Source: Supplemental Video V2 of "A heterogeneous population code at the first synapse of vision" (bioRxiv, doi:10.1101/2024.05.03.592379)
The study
The authors use two-photon imaging in immobilised, living zebrafish larvae (6-7 days old) to measure how cone photoreceptors release glutamate when light changes, focusing on red cones.

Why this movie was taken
It shows a line scan through the pedicles (synaptic terminals) of four neighbouring cones. Horizontal cells express the glutamate sensor SFiGluSnFR (shown in grey, brighter when glutamate rises); their dendritic tips enter the cone pedicles, so each separate signal reports release from one cone. Each line is 128 pixels, scanned at 1 kHz; each frame displays 100 line scans, so left-right is position along the line, and up-down is presumably time rather than space. The far-right pedicle is the paper's cone 1, the far-left its cone 2. Full-field amber light (590 nm) is bright, with off-steps of 5 to 100 ms in pseudorandom order. The text available does not explain the square at lower left; it may mark the stimulus. No scale bar or clock is given.

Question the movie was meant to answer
How does the glutamate signal at each neighbouring cone behave during off-steps of different duration?

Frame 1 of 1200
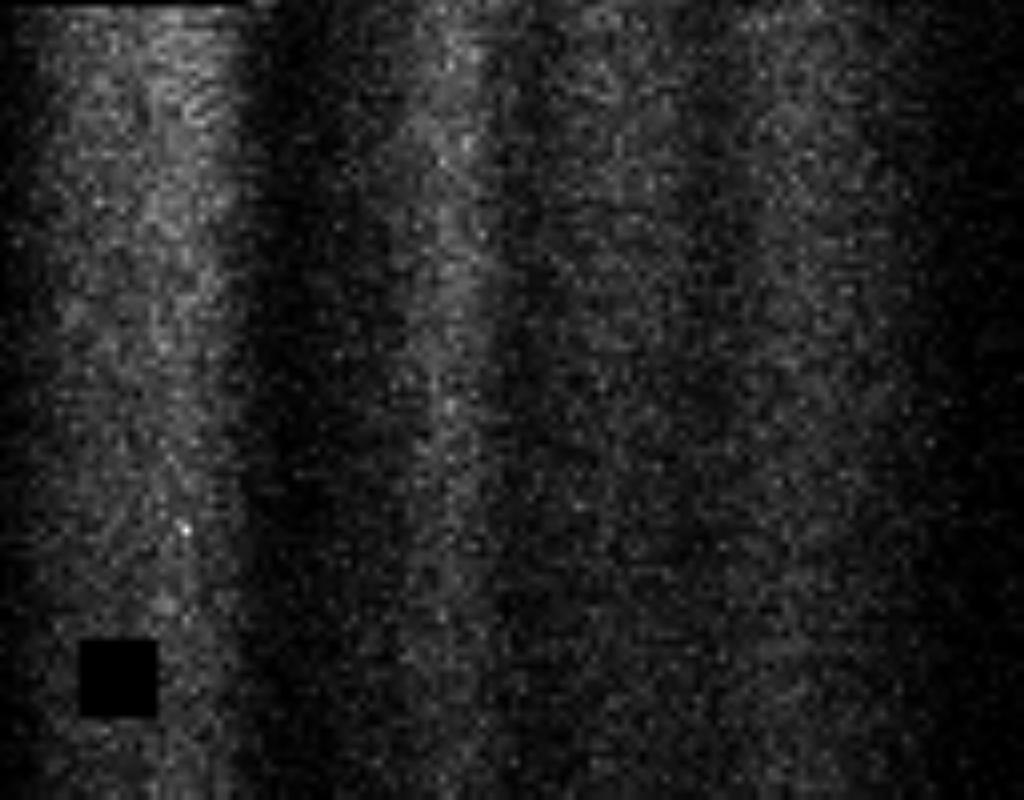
Cone photoreceptors signal light by releasing less glutamate. In darkness, open cGMP-gated channels keep the cone depolarised, calcium channels at its pedicle stay active, and synaptic ribbons release vesicles continuously. Light closes the cGMP-gated channels, hyperpolarises the cone and slows release. Horizontal cell dendrites push into each pedicle beside the ribbons, so SFiGluSnFR on their membrane samples glutamate close to where it is released. Brief dark steps from bright amber light will test how long a cone needs to depolarise and restart release, and whether neighbours respond alike.

Here the four pedicles form separate bands, divided by darker gaps where there is little sensor signal. The far-left terminal, cone 2, is brightest and the far-right, cone 1, dimmer, but resting brightness also depends on sensor expression and focus, so it does not rank their release rates. If time runs downward, the signal falls by roughly 35–55% within this 100 ms, and it does so at all four pedicles together. The square is dark, so amber light is not an obvious cause. A fall shared by every pedicle at the very start of scanning could mean that the laser briefly excites the cones, or that the sensor loses brightness as illumination begins. Isolated bright pixels are probably photon noise rather than single vesicles.

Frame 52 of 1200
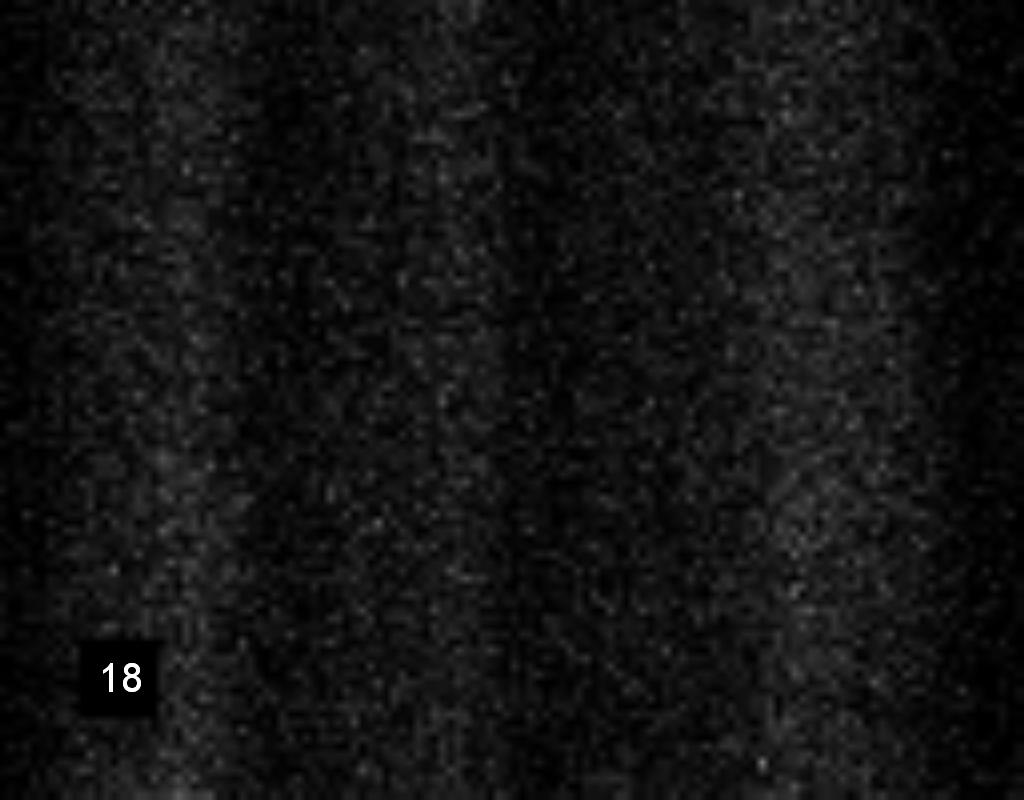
Light has cut the cones' tonic glutamate release. While the square stayed black, for the first second, SFiGluSnFR recovered from its initial dip and stayed high at all four pedicles, as expected of cones held depolarised in darkness. When the square turns white (frame 21), the signal falls smoothly to a floor over about 100 ms. It loses roughly half or more at cone 2 and the middle cones but only about a quarter at cone 1, which now matches or exceeds cone 2. Uniform bleaching would lower each by a similar fraction, and the fall is timed to light, so the unequal loss suggests that the cones differ in how far light suppresses release, though unequal background or sensor expression could contribute.

The square then alternates between white and black with numbers (10, 5, 30, now 18), which probably mark light on and the off-step duration in ms. The black square at the start therefore meant darkness. The dip in frame 1 had recovered by frame 3, so it was neither amber light nor lasting bleaching. The study's other cone recording shows a similar fall as its scan starts in darkness. Each 100 ms block is shown for two frames. During these brief off-steps no pedicle shows a glutamate rise clearly above noise. Phototransduction probably low-pass filters them, but small responses may need averaging over repeats.

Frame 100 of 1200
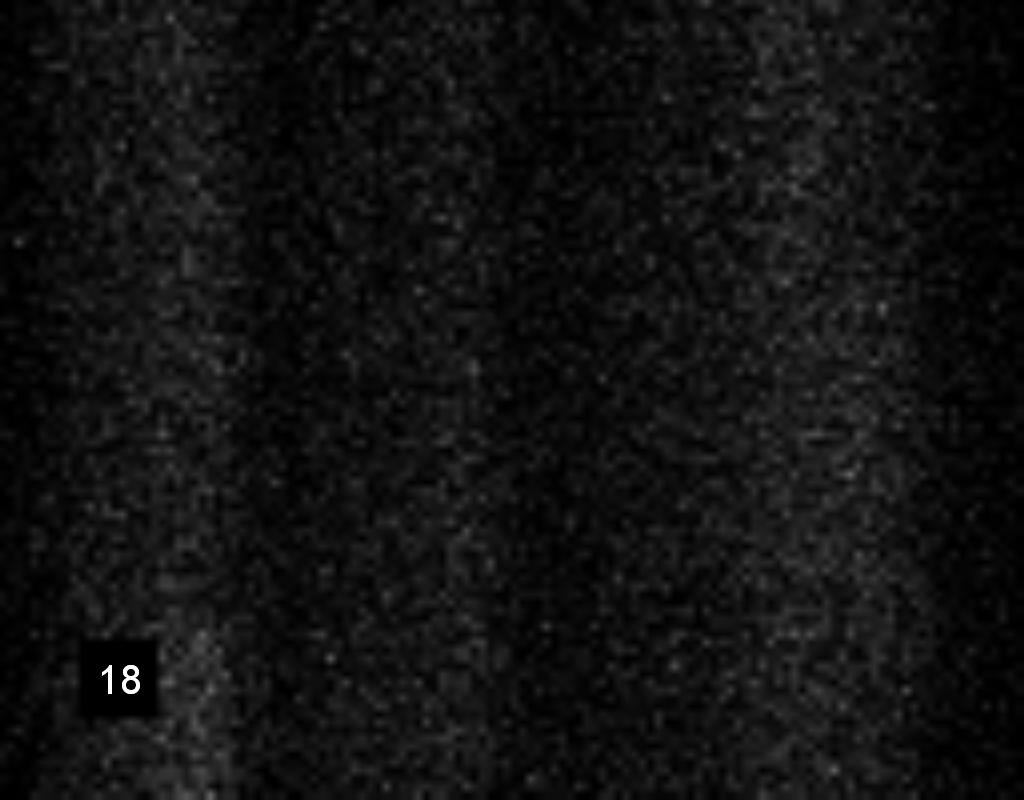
The cones stay suppressed by the amber background even when darkness lasts 100 ms. Three 100 ms steps and a 40 ms step in this interval drive no abrupt release at any pedicle; only the last 100 ms step lifts cone 1, slowly and by about a fifth. The light has been on only briefly, so phototransduction is probably still near saturation, and too few cGMP-gated channels reopen in time to depolarise the pedicle.

Single cones nevertheless raise their release on their own. The middle cone beside cone 2 bursts during a 5 ms step (frame 85) and again, early in the block, during a 10 ms step (frame 93). Now, in this 18 ms step, SFiGluSnFR at cone 2 brightens fairly abruptly in the last fifth or so of the lines, roughly 20 ms if time runs downward, while the middle cones and cone 1 show no matching step. A scanner or laser fluctuation would affect all four. Steps five to twenty times longer fail in the same period, so these bursts are more likely spontaneous vesicle release than delayed responses to dark. Cone 2 was also brighter in one earlier light-on block (frame 91). Baselines have fallen little since the light came on.

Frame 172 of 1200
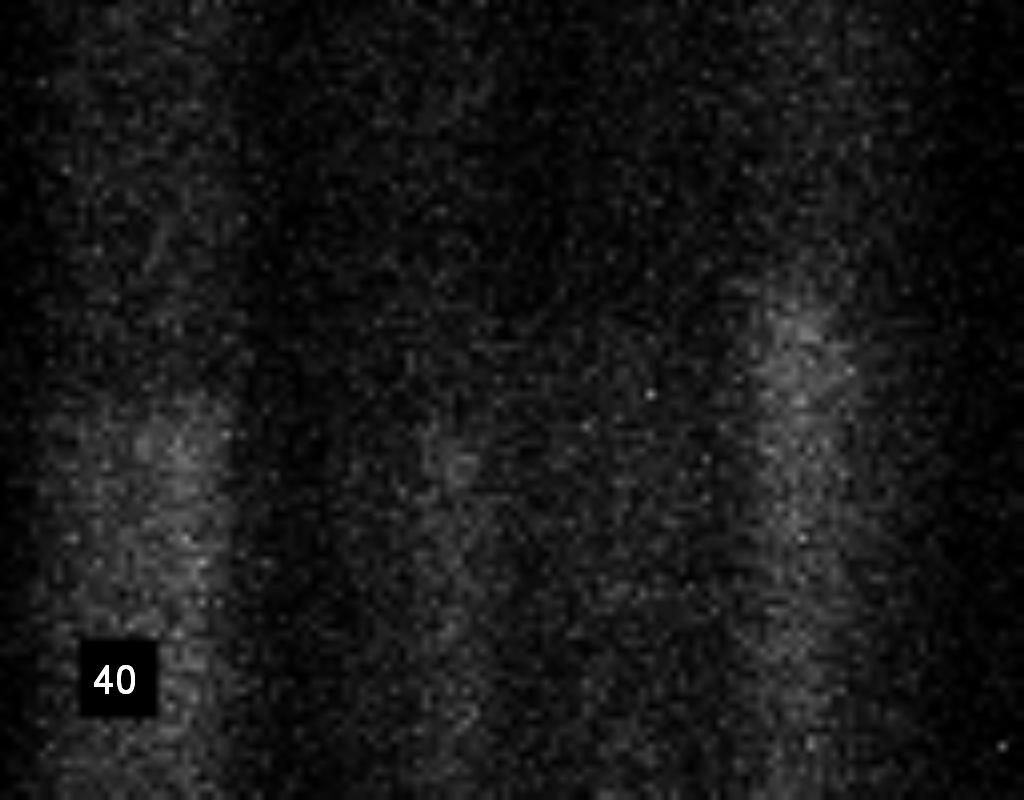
The cones have now regained dark-driven release, but they do not start together. The first clear responses came with 50 ms steps (frames 125–129), at cone 1 and more variably at cone 2 and its neighbour, about halfway down the lines. Since then cone 1's onset has moved earlier, from about line 50 to line 35, and a 100 ms step that once did nothing now drives large release. Continued light probably lets phototransduction adapt: known calcium feedback counteracts saturation and speeds its shut-off (PMC10165083).

During this 40 ms off-step, cone 1 jumps first, near line 35. Cone 2 follows about 15 ms later, with a weaker rise in the middle cone beside it; the remaining cone rises only faintly. At cones 1 and 2, SFiGluSnFR rises within a few lines and then fades over tens of milliseconds. The staggered onsets argue against a shared laser artefact.

Such a sharp rise suggests several vesicles fusing nearly together, perhaps when voltage-gated calcium channels cross threshold. The slow fall probably mixes glutamate clearance with sensor unbinding. The last 30 ms step drove a similar jump in cone 1 but none clear in cone 2, so the neighbours differ. A filtered light signal may therefore trigger abrupt release. Where darkness begins within the frame is unknown, so these are not yet true latencies.

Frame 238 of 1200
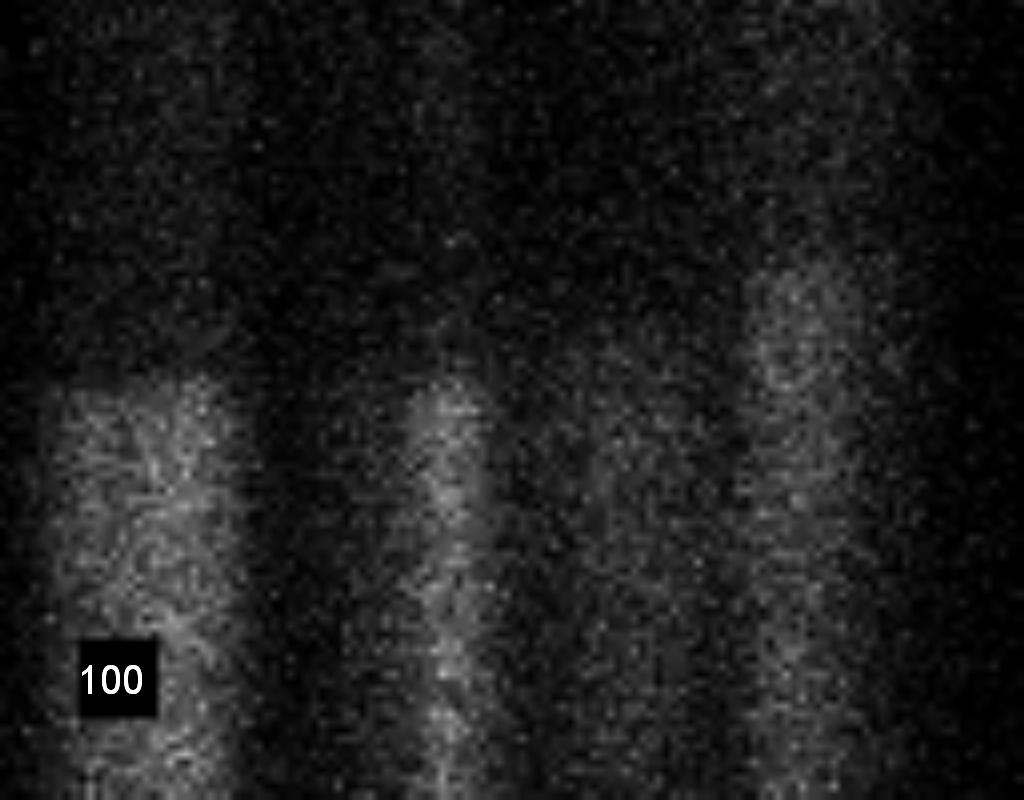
More cones join as darkness lengthens, and each seems to have its own threshold. With the latest 14 ms step, no pedicle clearly responds; with 30 ms, cone 1 jumps and the middle cones rise partly but cone 2 only flickers; with 40 ms, cone 2 joins strongly; and with this 100 ms step all four release. Cone 2 and its neighbour stay bright to the last lines, rather than fading as after 40 ms, which would fit continued depolarisation sustaining ribbon release until light returns. Cone 1 gains little beyond 30 ms.

Cone 1 again leads cone 2 by about 15 ms, with the middle cones between, so the order looks intrinsic, perhaps set by phototransduction speed or calcium-channel activation. Duration is not the only factor: early in the movie a 100 ms step barely moved any cone, and onsets are still creeping earlier, so the cones are probably still light-adapting and regaining responsiveness.

Each block starts from the suppressed level, even the light block that follows a 100 ms step ending bright. The blocks are therefore excerpts with gaps between them, and elapsed time cannot be read from frame numbers.

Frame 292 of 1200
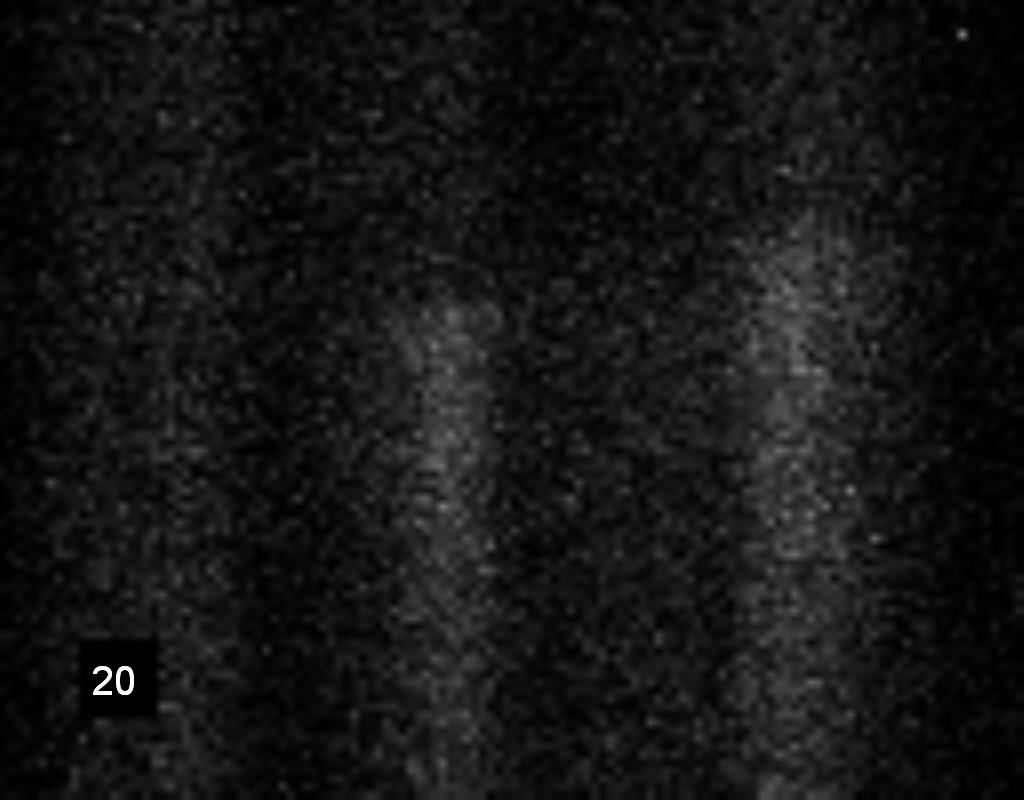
Each cone has its own duration threshold, but a cone can also fire without its neighbours. Cone 1 and the middle cone beside cone 2 jump during this 20 ms off-step, while cone 2 stays silent and the remaining cone rises only faintly. A 50 ms step just before recruited all four, with cone 2 nearly as strong as after 100 ms, while 12 ms recruited none. A regenerative calcium-channel depolarisation synchronising vesicle fusion at the ribbons could explain such abrupt release, but I see only glutamate.

The middle cone beside cone 2 also fired alone during a 10 ms step (frame 277), as strongly and abruptly as it does now, although cone 1, the easiest to trigger, did not move. It had burst in a light-on block too, so this cone probably releases spontaneously as well as in response to dark. In an earlier 20 ms trial it rose only partly, so outcomes near threshold vary. Cone 1's onset stays near line 30, leading this neighbour by about 9 ms, whereas the neighbour lagged by about 15 ms after 100 ms. Cone 1's lead looks stable, but the middle cones' order does not. Cone 2's silence here makes its isolated 18 ms event more likely spontaneous.

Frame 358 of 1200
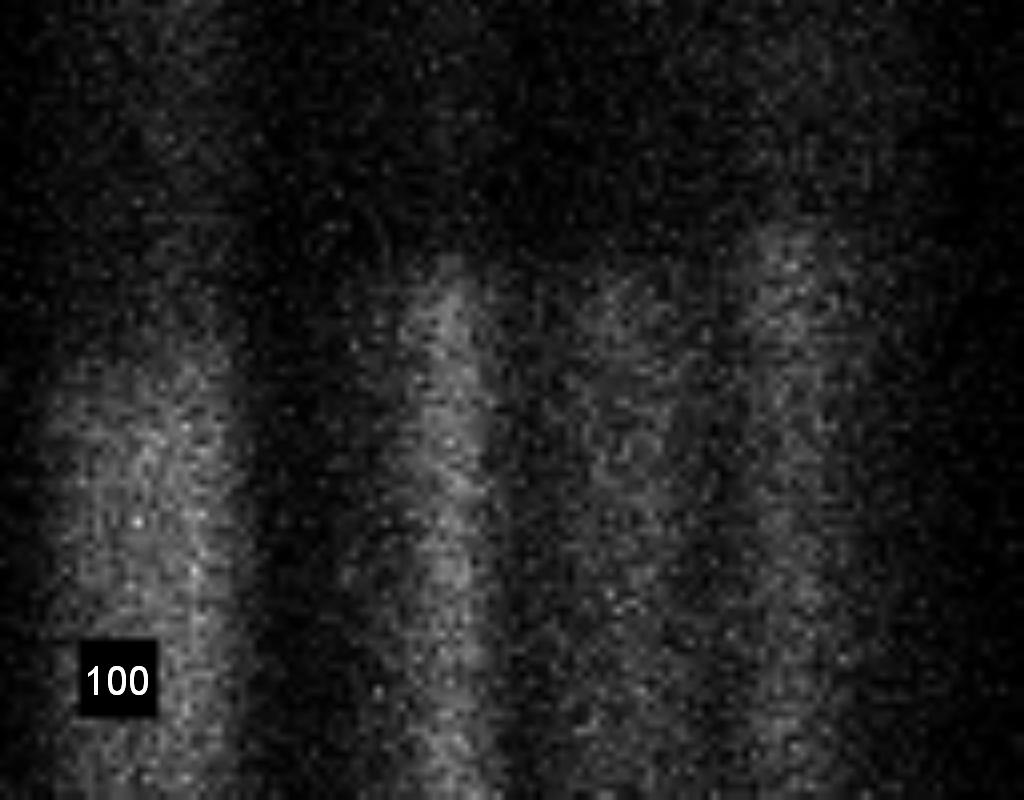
The cones' release onset is set mainly by when darkness begins, while the length of the step governs whether release starts and how well it is maintained. All four pedicles jump in this 100 ms step, and their onsets closely match those in the 50 ms steps just before: cone 1 first near line 28, the middle cones about 5 ms later, and cone 2 about 15 ms after cone 1. Once a cone crosses threshold, further darkness adds little to its initial jump. Darkness does sustain release: the middle cone beside cone 2 holds its peak to the last lines here but loses much of it by then after 50 ms, and cone 2 fades slightly less than after 50 ms. Cone 2's lag is stable enough to suggest slower phototransduction or a higher calcium-channel threshold, but glutamate alone cannot separate these.

A 14 ms step now raises cone 1 by about half its full jump, so its response near threshold is not strictly all-or-none. The previously faint middle cone now starts distinctly and far more strongly, and cone 2's middle neighbour lags cone 1 by only about 5 ms, so the earlier 15 ms was not a fixed delay.

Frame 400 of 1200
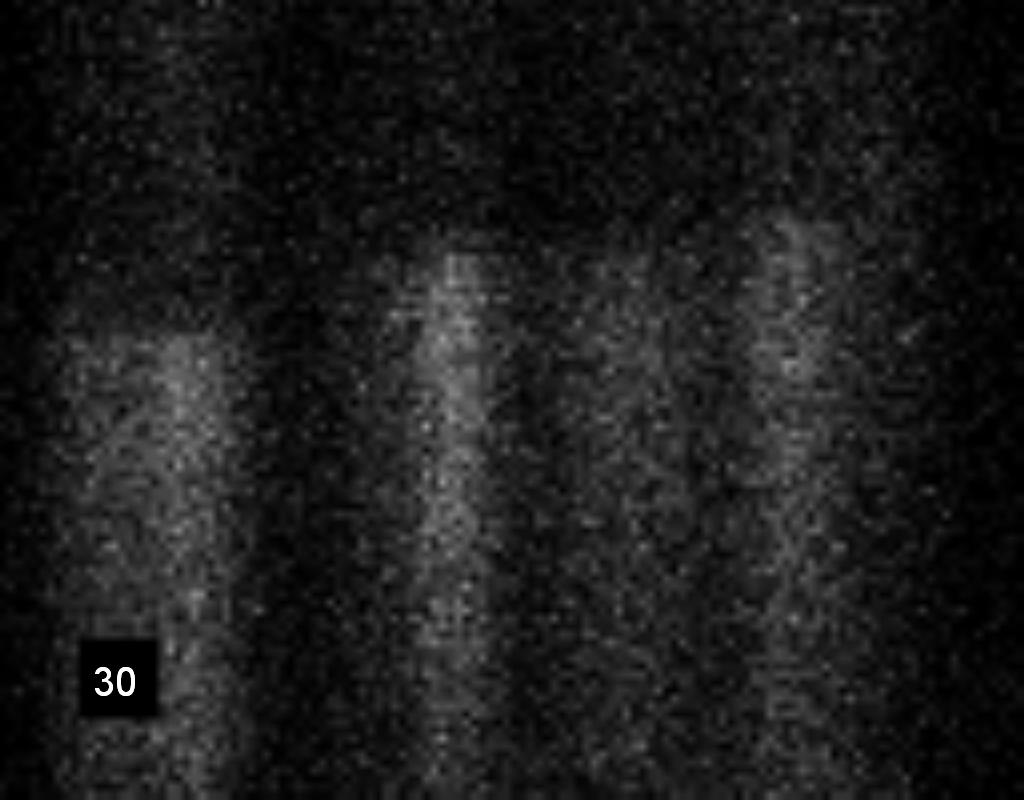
The cones now join in a fairly regular sequence as darkness lengthens, and the easiest cone to trigger also releases first. No pedicle jumps clearly with 10 ms of darkness. At 14 ms cone 1 clearly brightens, by about two-thirds of its full jump and slightly late, and its middle neighbour rises by about a third; at 20 ms both middle cones jump while cone 2 stays silent; and this 30 ms step recruits all four. Their onsets follow the same order: cone 1 near line 27, the middle cones about 5 ms later, and cone 2 about 15 ms after cone 1. Similar depolarising voltages reaching different calcium-channel thresholds could explain both orders, though slower phototransduction in cone 2 remains possible.

Cone 2 only flickered in the 30 ms step at frame 233, so its threshold is not fixed. It has probably become more responsive through light adaptation, although trial variability could contribute. Its jump is abrupt but fades sooner than after 100 ms, again suggesting that longer darkness mainly sustains release.

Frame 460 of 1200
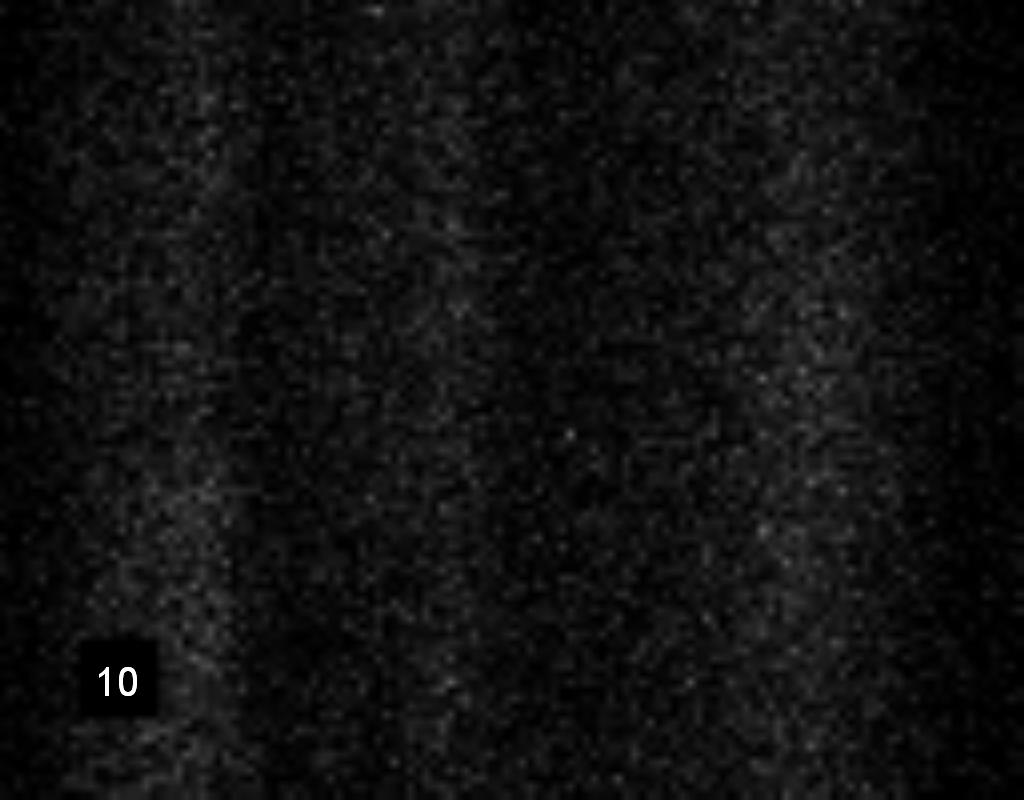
The cones now show two kinds of release: bursts locked to darkness and bursts that look spontaneous. During this 10 ms step, cone 2 brightens modestly around line 60, about 18 lines later than its start after 30 ms. It stayed silent through 16 and 14 ms steps just before, so a response to only 10 ms of darkness is unlikely. The middle cone beside it burst more strongly, alone, late in another 10 ms block (frame 413) and in a light-on block (frame 451). Each event stays within one pedicle, so shared laser noise is improbable. Chance opening of calcium channels could release several vesicles together even in light, which supports reading cone 2's earlier 18 ms event as spontaneous.

The recruitment order holds: 5 ms drives no clear response, 14 ms clearly raises cone 1 and its middle neighbour by about a third of that neighbour's full jump, and 16 ms adds both middle cones 4–6 ms later. They therefore need less darkness than the 20 ms I gave. Cone 1's 14 ms response starts near line 26, so its onset is not consistently delayed near threshold. Cone 2 rises partly, near lines 30–34, in two of the recent 20 ms steps, so its dark-evoked release may begin below 30 ms.

